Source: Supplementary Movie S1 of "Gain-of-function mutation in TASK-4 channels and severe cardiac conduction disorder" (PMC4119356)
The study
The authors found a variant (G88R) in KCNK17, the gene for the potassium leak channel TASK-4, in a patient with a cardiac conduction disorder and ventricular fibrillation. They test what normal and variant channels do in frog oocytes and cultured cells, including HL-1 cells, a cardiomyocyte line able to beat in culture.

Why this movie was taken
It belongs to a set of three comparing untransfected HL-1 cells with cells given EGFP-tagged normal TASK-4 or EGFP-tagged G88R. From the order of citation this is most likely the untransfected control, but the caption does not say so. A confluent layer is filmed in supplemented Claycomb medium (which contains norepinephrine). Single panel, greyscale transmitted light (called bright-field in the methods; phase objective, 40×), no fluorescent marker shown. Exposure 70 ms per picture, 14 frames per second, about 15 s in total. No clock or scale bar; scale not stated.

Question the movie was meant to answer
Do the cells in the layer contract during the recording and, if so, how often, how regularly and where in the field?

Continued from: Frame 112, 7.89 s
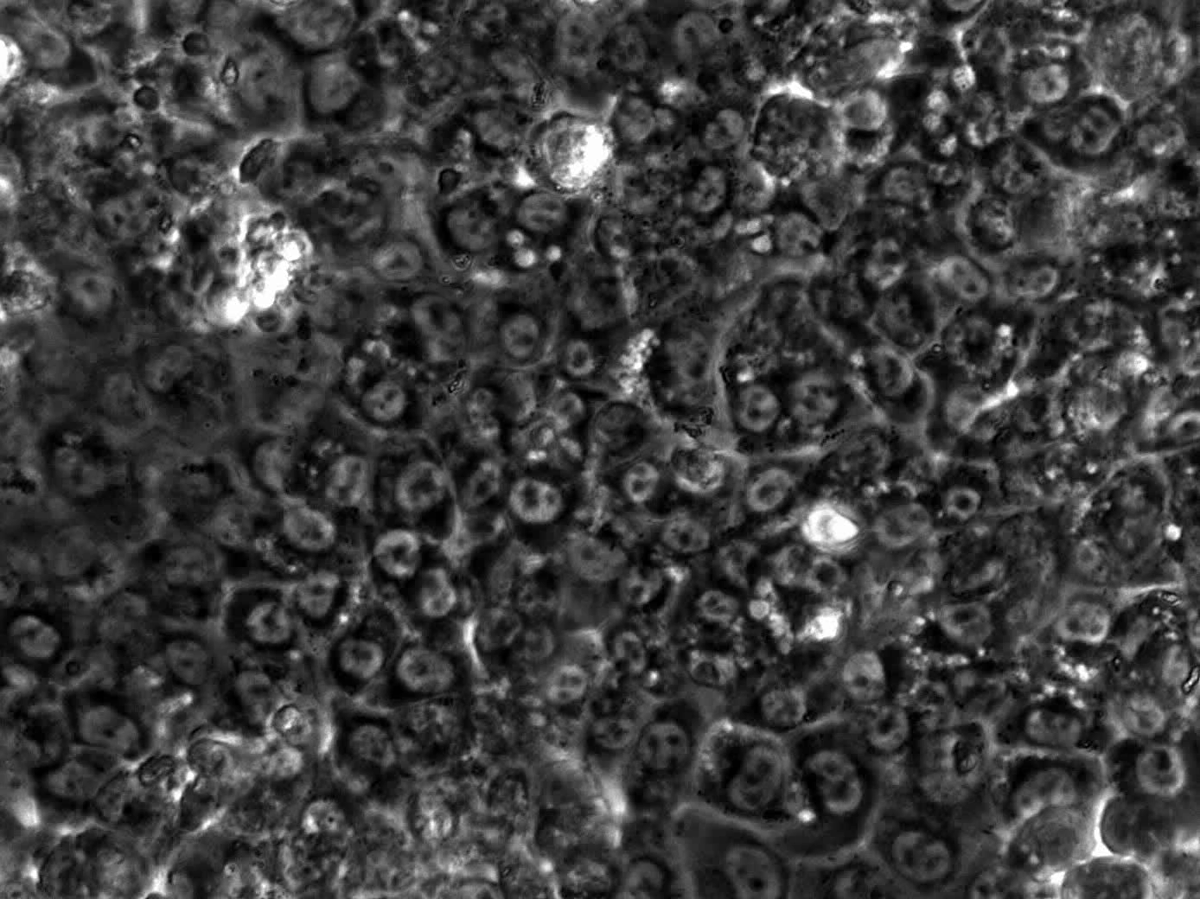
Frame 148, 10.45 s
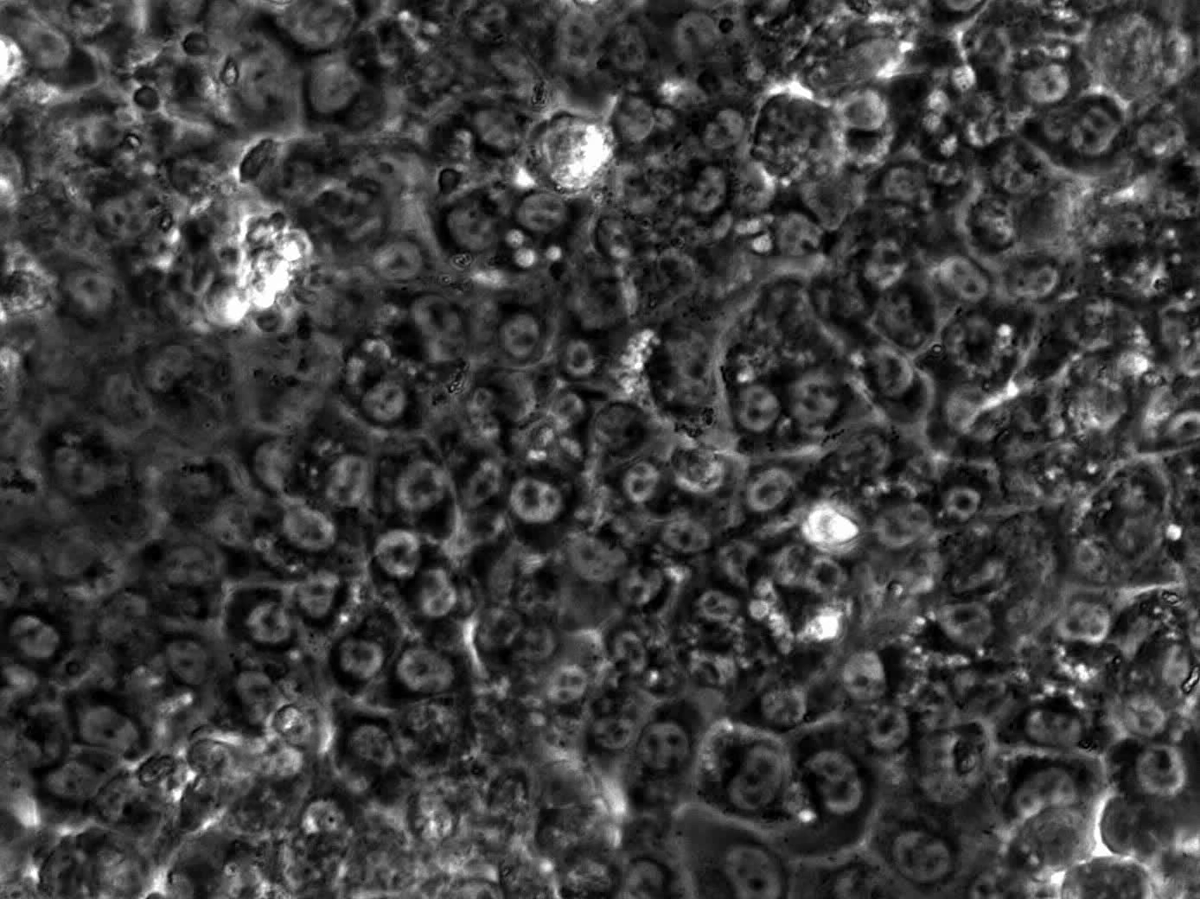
The rhythm continues unchanged through this interval: seven twitches peak from about 8.03 to 10.17 s, still 0.36 s apart, and the sheet is relaxed again at 10.45 s. The lower-left patch and the smaller ones left of centre, around the lower bright cell and toward the right keep beating together, with strokes of about the same size as before. Neither fatigue nor contracture is developing.

The rate, near 170 per minute, is brisk for this line; spontaneous activity of 1 to 1.5 per second was typical in HL-1 clones one to two days after plating (PMC3938655). Norepinephrine, dense coupling and temperature may all contribute, and none is varied here. If this is the control, beat rate is the most useful baseline it offers, because stroke size depends on local myofibrils and attachment as well as on excitation. Added potassium leak could slow firing without changing how visibly a cell shortens, and a still cell need not be electrically silent.

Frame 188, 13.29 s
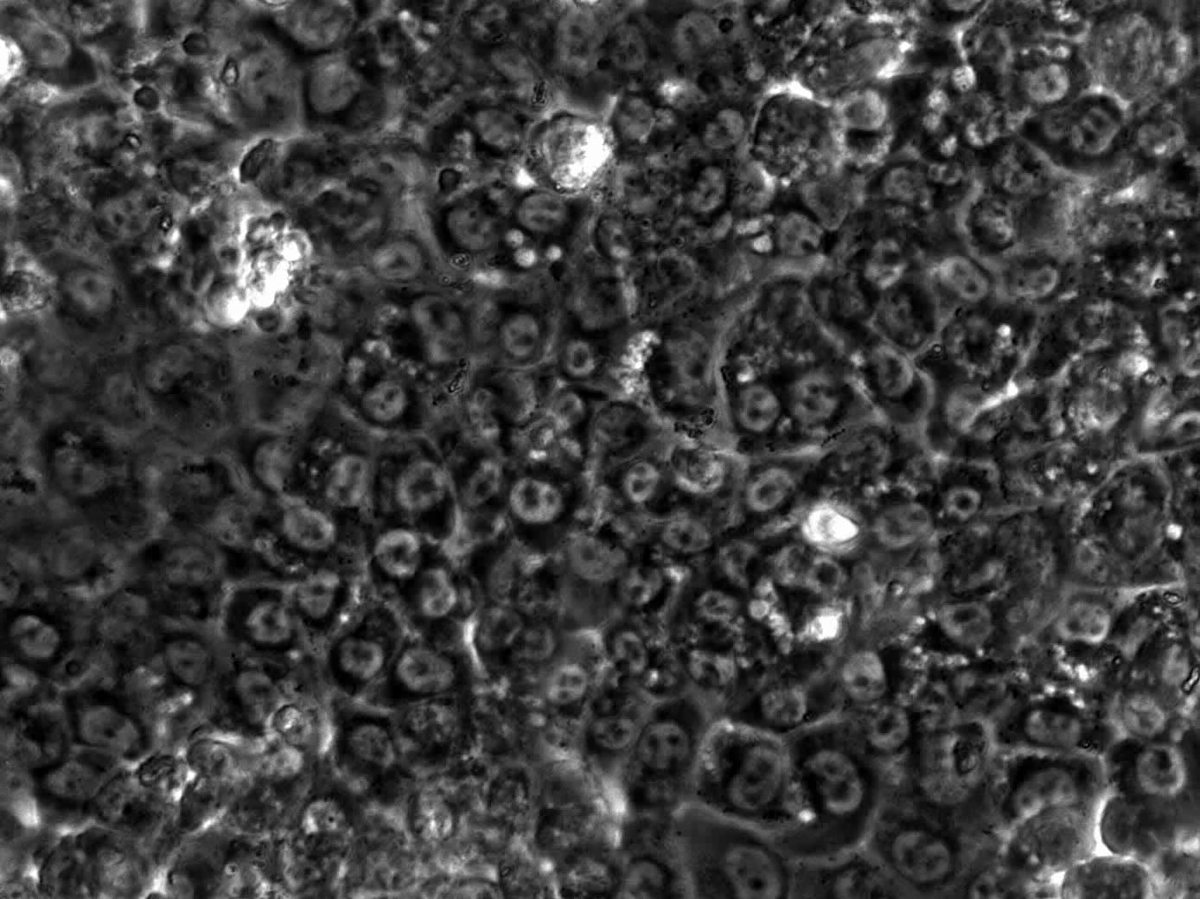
Eight twitches peak between about 10.52 and 13.08 s, and the sheet is relaxed again at 13.29 s. The interval still averages 0.36 s and varies by no more than about 0.02 s, which is finer than one picture and so may partly reflect the sampling. Every active patch follows each beat, including the lower left, the cells left of centre and those around the lower bright cell, so the excitation is conducted reliably and none of these patches shows block.

So even a rhythm suggests a single stable driver. It could be a group of pacemaking cells, inside or outside the field, whose diastolic depolarisation sets the pace; these need not be the cells that move most, since HCN4-rich cells elsewhere lay near contracting HL-1 clusters rather than within them (PMC4490601). A wave circulating through the culture could also produce fast, regular activation. The two differ in the path of excitation, which the movie samples too slowly to show: patches start within the same picture. Voltage or calcium recording would separate them.

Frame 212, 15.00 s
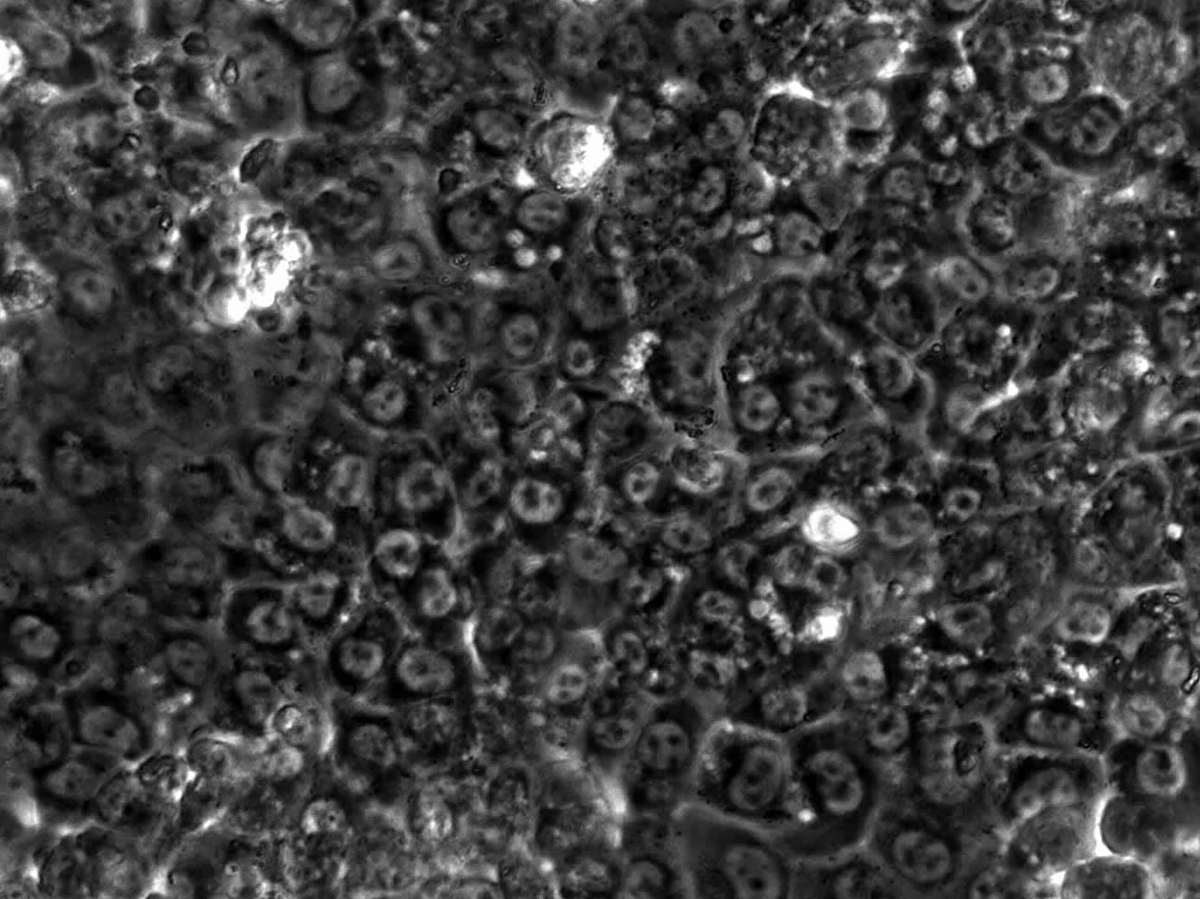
The sheet gives five more beats, peaking between about 13.44 and 14.86 s, and the recording stops while the last is still relaxing. At 15.00 s the lower-left cells and the packed cells left of centre are mostly back but have not reached their resting positions. The slight displacement among those packed cells is the tail of this beat, since it follows the same path as the earlier twitches and is shared with the other active patches.

That brings the total to 42 beats in 15 s, with none missed in the main patches and no slowing. Nuclei, borders and the bright rounded cells otherwise keep their resting layout, so the cells are coping with about 2.8 beats per second without lasting shortening. The cells between the patches remain nearly still to the end. They may conduct while shortening too weakly to see, because they hold few aligned myofibrils or are held by stiff attachments, or they may not be excited; contraction alone cannot tell these apart.

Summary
HL-1 cells are atrial-derived cardiomyocytes. In such cells, inward pacemaker and calcium currents drive action potentials, released calcium makes the myofibrils shorten, and gap junctions can share excitation. Adrenergic drive favours firing; potassium leak opposes it. Here the confluent layer beats throughout, with 42 twitches peaking from 0.14 to 14.86 s. Each reaches its peak within about one picture, is more than half shortened for about 0.13 s, and then relaxes fully. Nuclei and borders move by at most about a fifteenth of a nuclear width and return to the same places, so there is neither contracture nor migration.

The beats are easy to miss in widely spaced pictures because most of those pictures fall in the rest phase. Movement is strongest at the lower left. It is also clear among the packed cells left of centre, around and below the lower bright cell, near the right margin, at the upper right and at the left edge, where cells are pulled outward. All these patches share the rhythm.

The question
The movie answers most of it. The cells contract every 0.36 s, about 2.8 times per second or 167 per minute, with no missed beat or pause in the main patches. Intervals at the lower left stay within about 0.02 s of the mean; finer variability is unresolved at 14 pictures per second. Contraction is in several separate patches that start within the same picture, with cells between them nearly still. The order of activation is not resolved. Identity as the untransfected control is still an inference. It fits the other two movies in the set, which beat regularly but more slowly, about every 0.51 s and 1.12 s, as added potassium leak would predict if they are the transfected cells. With one field each, this cannot prove a channel effect.

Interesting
First, separate patches beat as one although tissue between them barely moves. Excitation probably passes through these quiet cells, which may hold few aligned myofibrils, or it may run around them. I am confident of the common rhythm and unsure of the route. Calcium or voltage imaging with motion mapping, then actinin and connexin staining, would separate these.

Second, the driver need not be a cell that moves. Contracting HL-1 cells elsewhere lacked HCN staining but often lay near HCN4-rich clusters (PMC4490601), and a circulating wave could also give a fast, regular rhythm. The upper-right cells may start roughly a hundredth of a second after the lower-left ones, but confidence is low, because the delay is well below one picture and twitch shapes differ. Conduction of 29 to 41 mm/s in two contracting HL-1 clones (PMC3938655) would cross a few hundred micrometres, probably the scale of this field, in about that time. Voltage imaging at several hundred pictures per second would show the source and path.

Third, a large cell right of centre, above the bright rounded cells, seems to hold two nuclei within one outline, suggesting incomplete cytokinesis or fusion. Confidence is moderate. A similar pair near the lower edge is doubtful, because a granular border appears to run between its nuclei. Membrane and DNA staining would settle both, and lineage imaging would show their origin.

